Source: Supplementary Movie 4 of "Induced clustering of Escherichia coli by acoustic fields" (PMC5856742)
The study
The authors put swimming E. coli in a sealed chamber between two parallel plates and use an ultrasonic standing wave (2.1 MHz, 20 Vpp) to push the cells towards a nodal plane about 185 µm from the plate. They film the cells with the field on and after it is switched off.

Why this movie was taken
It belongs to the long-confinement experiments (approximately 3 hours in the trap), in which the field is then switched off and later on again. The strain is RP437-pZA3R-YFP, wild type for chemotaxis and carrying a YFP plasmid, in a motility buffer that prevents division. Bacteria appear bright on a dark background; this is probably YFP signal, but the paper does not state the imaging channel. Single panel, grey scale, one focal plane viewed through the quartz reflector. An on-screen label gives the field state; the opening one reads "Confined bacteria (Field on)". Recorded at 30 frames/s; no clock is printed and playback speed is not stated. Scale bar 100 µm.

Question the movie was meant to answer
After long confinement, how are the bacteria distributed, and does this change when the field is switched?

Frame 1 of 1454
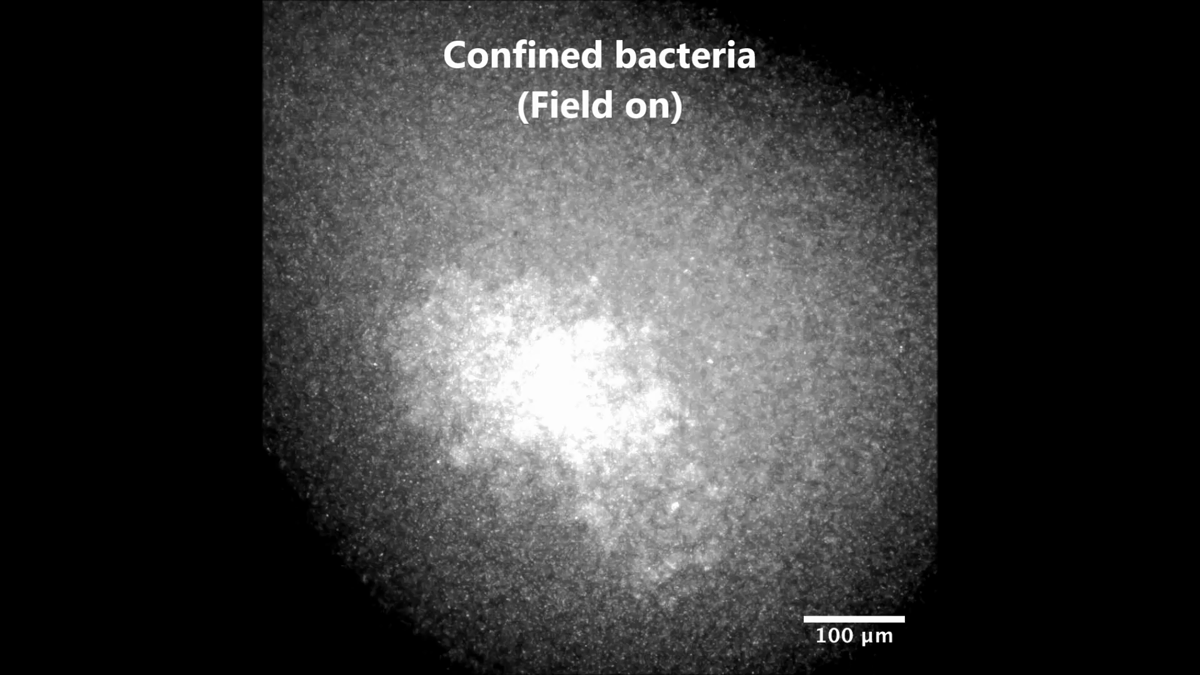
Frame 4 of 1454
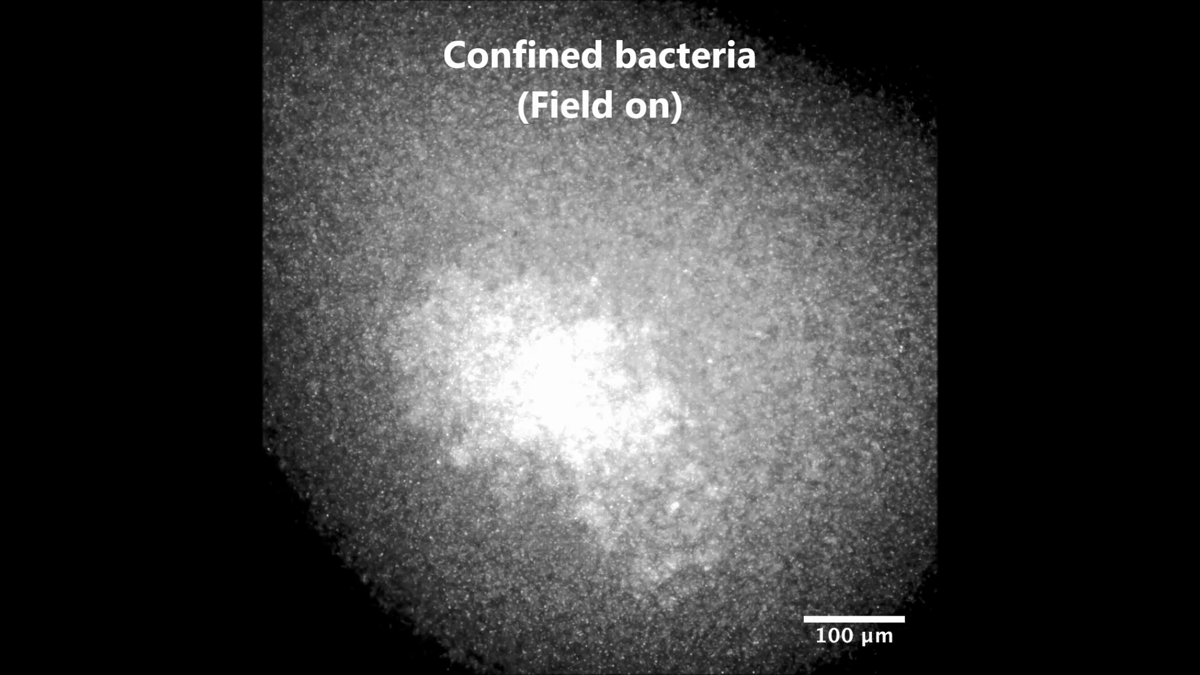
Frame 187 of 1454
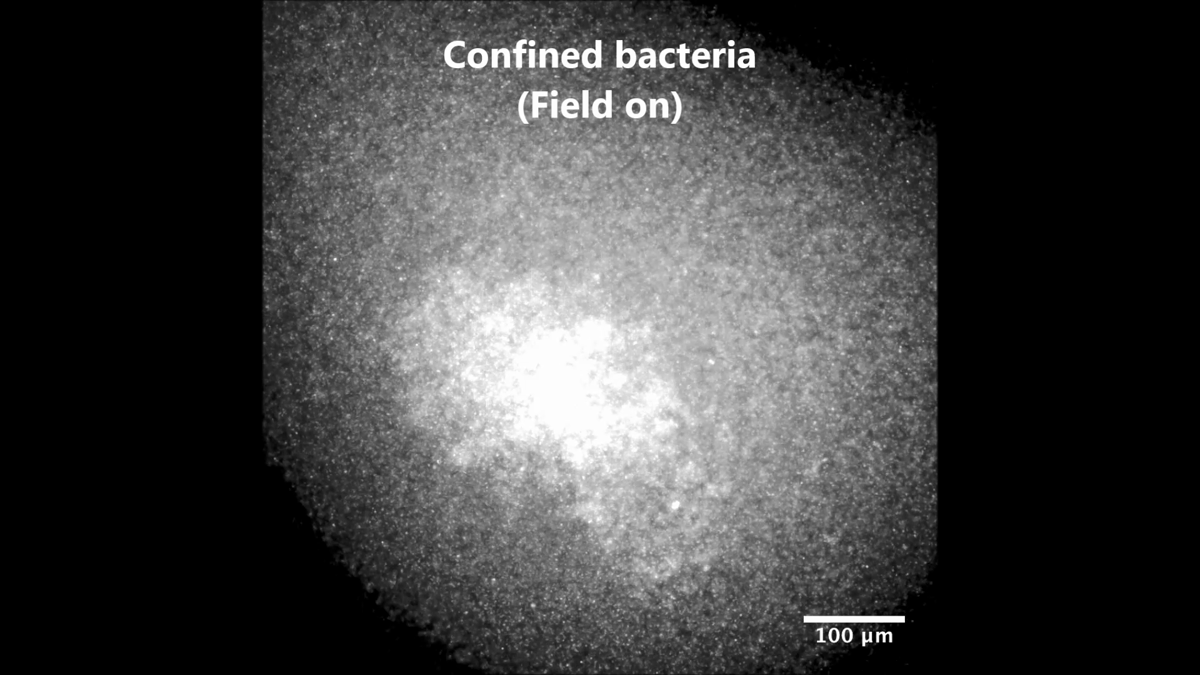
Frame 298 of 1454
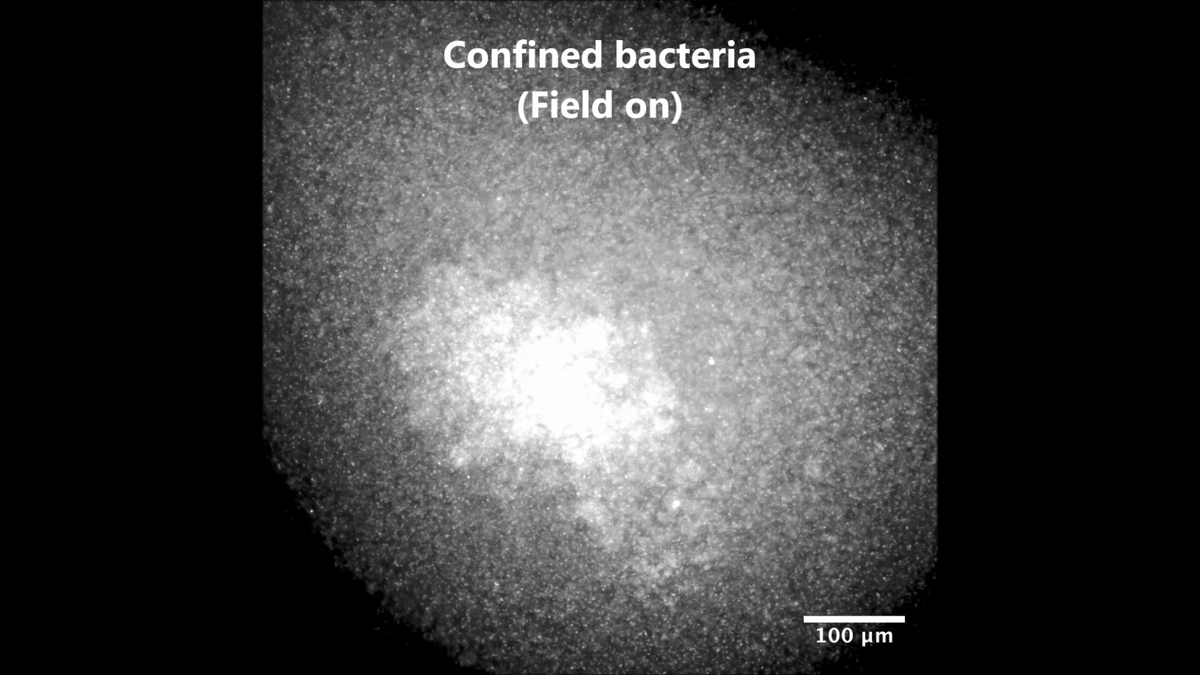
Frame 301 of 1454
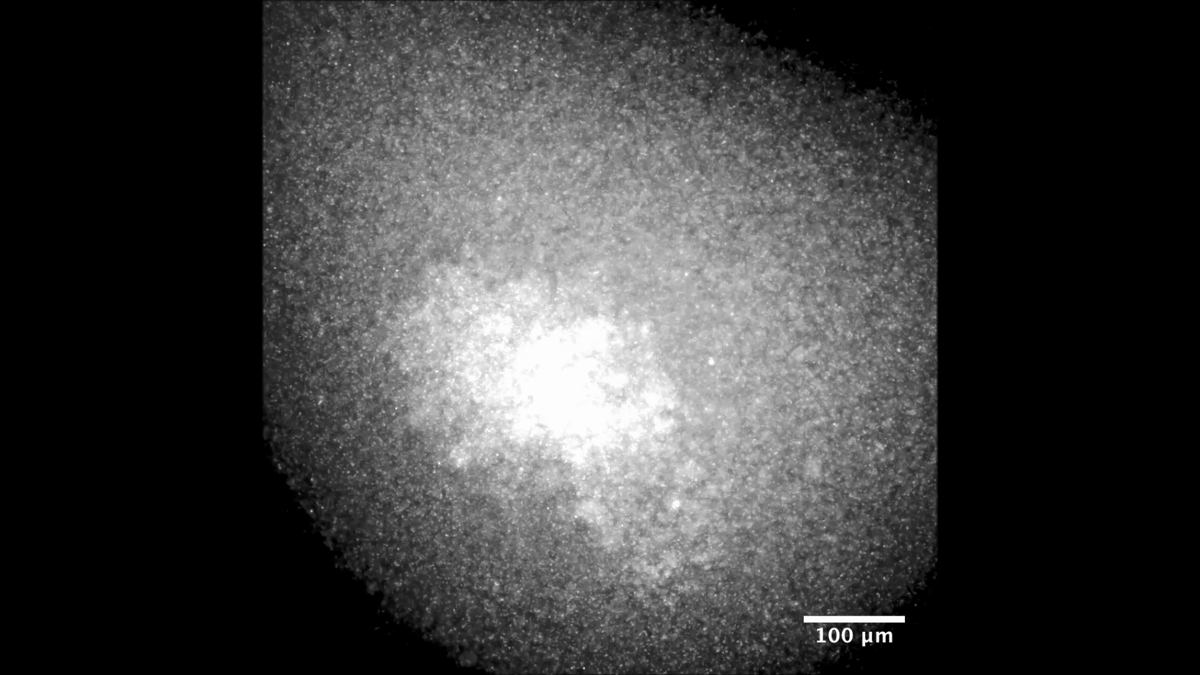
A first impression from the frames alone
Nearly all cells of a motile strain appear not to swim after long confinement. This strain normally swims, but the lawn keeps about 60-75% of its fine pattern over 0.6 s at assumed real time, and specks move only about 1-2 µm. Known run speeds predict 12-18 µm. The lawn is looser than the core, so jamming alone is a weak explanation. Loss of proton motive force through oxygen depletion or energy shortage is a plausible guess; flagellar damage, light damage, death or direct acoustic effects are alternatives. Motility loss would change what an acoustic trap of living cells actually tests.

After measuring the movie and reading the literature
Few visible bacteria swim fast after long trapping
After about three hours in a sealed sound trap, most E. coli that could be tracked around the clump made only small movements and very few swam fast, both with the sound on and after it was switched off, but this is one movie and the cause is untested.

What is missing comes first. There is no untrapped 3 h control, no oxygen or viability reading and no second 3 h movie, so the cause cannot be tested from these files.

E. coli in this study swam at 24-26 µm/s before trapping. In Movie 4, after about 3 h, cells that can be tracked hardly travel. Straight runs above 10 µm/s occur in about 80 of 5212 track windows in three lawn regions and 16 of 418 in two regions after release, against 327 of 930 in Movies 1 and 3. Mean-squared displacement at 0.4 s is 1.7-3.7 µm², against 43-48 µm² in the three other movies. Without any tracking, the fine pattern keeps 0.48-0.76 of its correlation over 0.6 s, while trapped cells of Movies 1-3 keep 0.00-0.01. When 10% synthetic swimmers were added, the tracker found them.

Several results go against a total loss. Fast runs, though few, exceed a Brownian null. By a looser criterion, 5-11% of lawn tracks and 15-22% of released tracks exceed 8 µm/s, and released specks move at about 4-5 µm/s with faster-than-diffusive spread. Just after re-trapping the pattern memory falls to 0.34-0.40 while the layer flows outward. Drift, convection, linking errors or weak swimming could each contribute. Swimmers may also have left the focal plane.

Slowed playback would undo the finding. In five hand-picked tile-frames with clean streaks, smear within one exposure fits real time within about a factor of two; most tiles were unusable. Jamming is a weak explanation for the lawn and for released cells, but cell density was not matched between movies and the core may well be jammed.

The best-supported reading is strongly reduced swimming among the visible cells of one movie. A run-down of oxygen or energy in a sealed chamber is the leading, untested cause. The nearest paper opened, PMC12541401, links immotile E. coli cores to measured anoxia. Serine, light, heat, ultrasound damage, death and selection remain open.

The source paper says cells inside clusters are less motile and entangle, while faster cells swim at the periphery. Figures 2-5 show no 3 h data. What is added is a count: the lawn, and cells after release, are also slow. A cluster that does not disperse may therefore partly reflect poor swimming, although entanglement is not excluded. The deciding test is tracking trapped and untrapped cells over 3 h with an oxygen sensor, then re-aerating.

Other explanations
1. Slowed playback (about 5%). In five hand-picked tile-frames of 42 with clean streaks, streak length minus width is 2.6-5.7 µm against 9-23 µm moved per three frames, ratio 0.17-0.35; about 0.27-0.30 is expected for 30 ms exposure at real time. The other tile-frames were unusable, so this is a rough check that disfavours several-fold slowing.
2. Jamming or entanglement alone (about 15%). For: the core keeps 0.86; cell density was not matched to the other movies. Against: the looser lawn is slow, and released specks rarely run.
3. Direct acoustic holding (about 5%). Against: Movies 1-3 move fast with the field on, though part of that may be recirculating flow; few runs after release.
4. Tracking or codec bias (about 5%). Key-frame pulsing every 30 frames. The linking cap was 30 µm/s in Movie 4 but 45 in the controls, and lawn spacing of about 6 µm favours short links. Against: synthetic 20 µm/s swimmers were recovered, though added as coordinates and not pixels, and pattern memory needs no linking. The core is partly saturated, so its value is weak.
5. Selection (about 20%, can coexist): swimmers left the plane and non-swimmers accumulated at the node. Not excluded.
6. Other causes of motility loss: light, heating, ultrasound damage to flagella, death. Not separable.

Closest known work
PMC12541401 (opened, passages), nearest: motile E. coli in quasi-2D droplets form an immotile core where oxygen is zero, with a motile shell. Same: confinement makes a motile strain immotile. Differs: no ultrasound, denser, oxygen measured and supplied at the edge. Left as new: a count of reduced motion in the lawn and after release in a 3 h acoustic trap; the mechanism is not new and is untested here.
PMC4792924 (opened, passages): acoustically trapped Janus swimmers stay active and explode outward on release. Differs: synthetic, no motility loss.
PMC6092124 (opened, passages): DDM of E. coli speed in sealed capillaries; method parallel only.
PMC11238424 (not opened, abstract opening only): packed motile E. coli become unable to move; density-driven.
PMC5856742 (source, opened).

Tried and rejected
'Completely immotile' and 'nearly all cells': rejected; about 80/5212 lawn and 16/418 released windows are fast runs, above the Brownian null, and released motion is faster than diffusive. Drift as the cause of control decorrelation: shift search leaves at most 0.04. Bottom-left lawn shows near-ballistic relaxation (beta 1.4-1.7) and drift of about 1-1.5 µm/s, so some of its motion is flow. Movies 2 and 3 roughly match Figure 4 seconds, which does not prove Movie 4's playback. Black-corner correlation not used. All-pairs histograms show no separate fast peak but are less sensitive. Field-off pattern memory in Movie 4 (0.26 at 0.6 s) is low-contrast and defocused and not used. The first correlation script printed nothing. Searches 29, 31, 33, 35 and 36 gave no closer match.

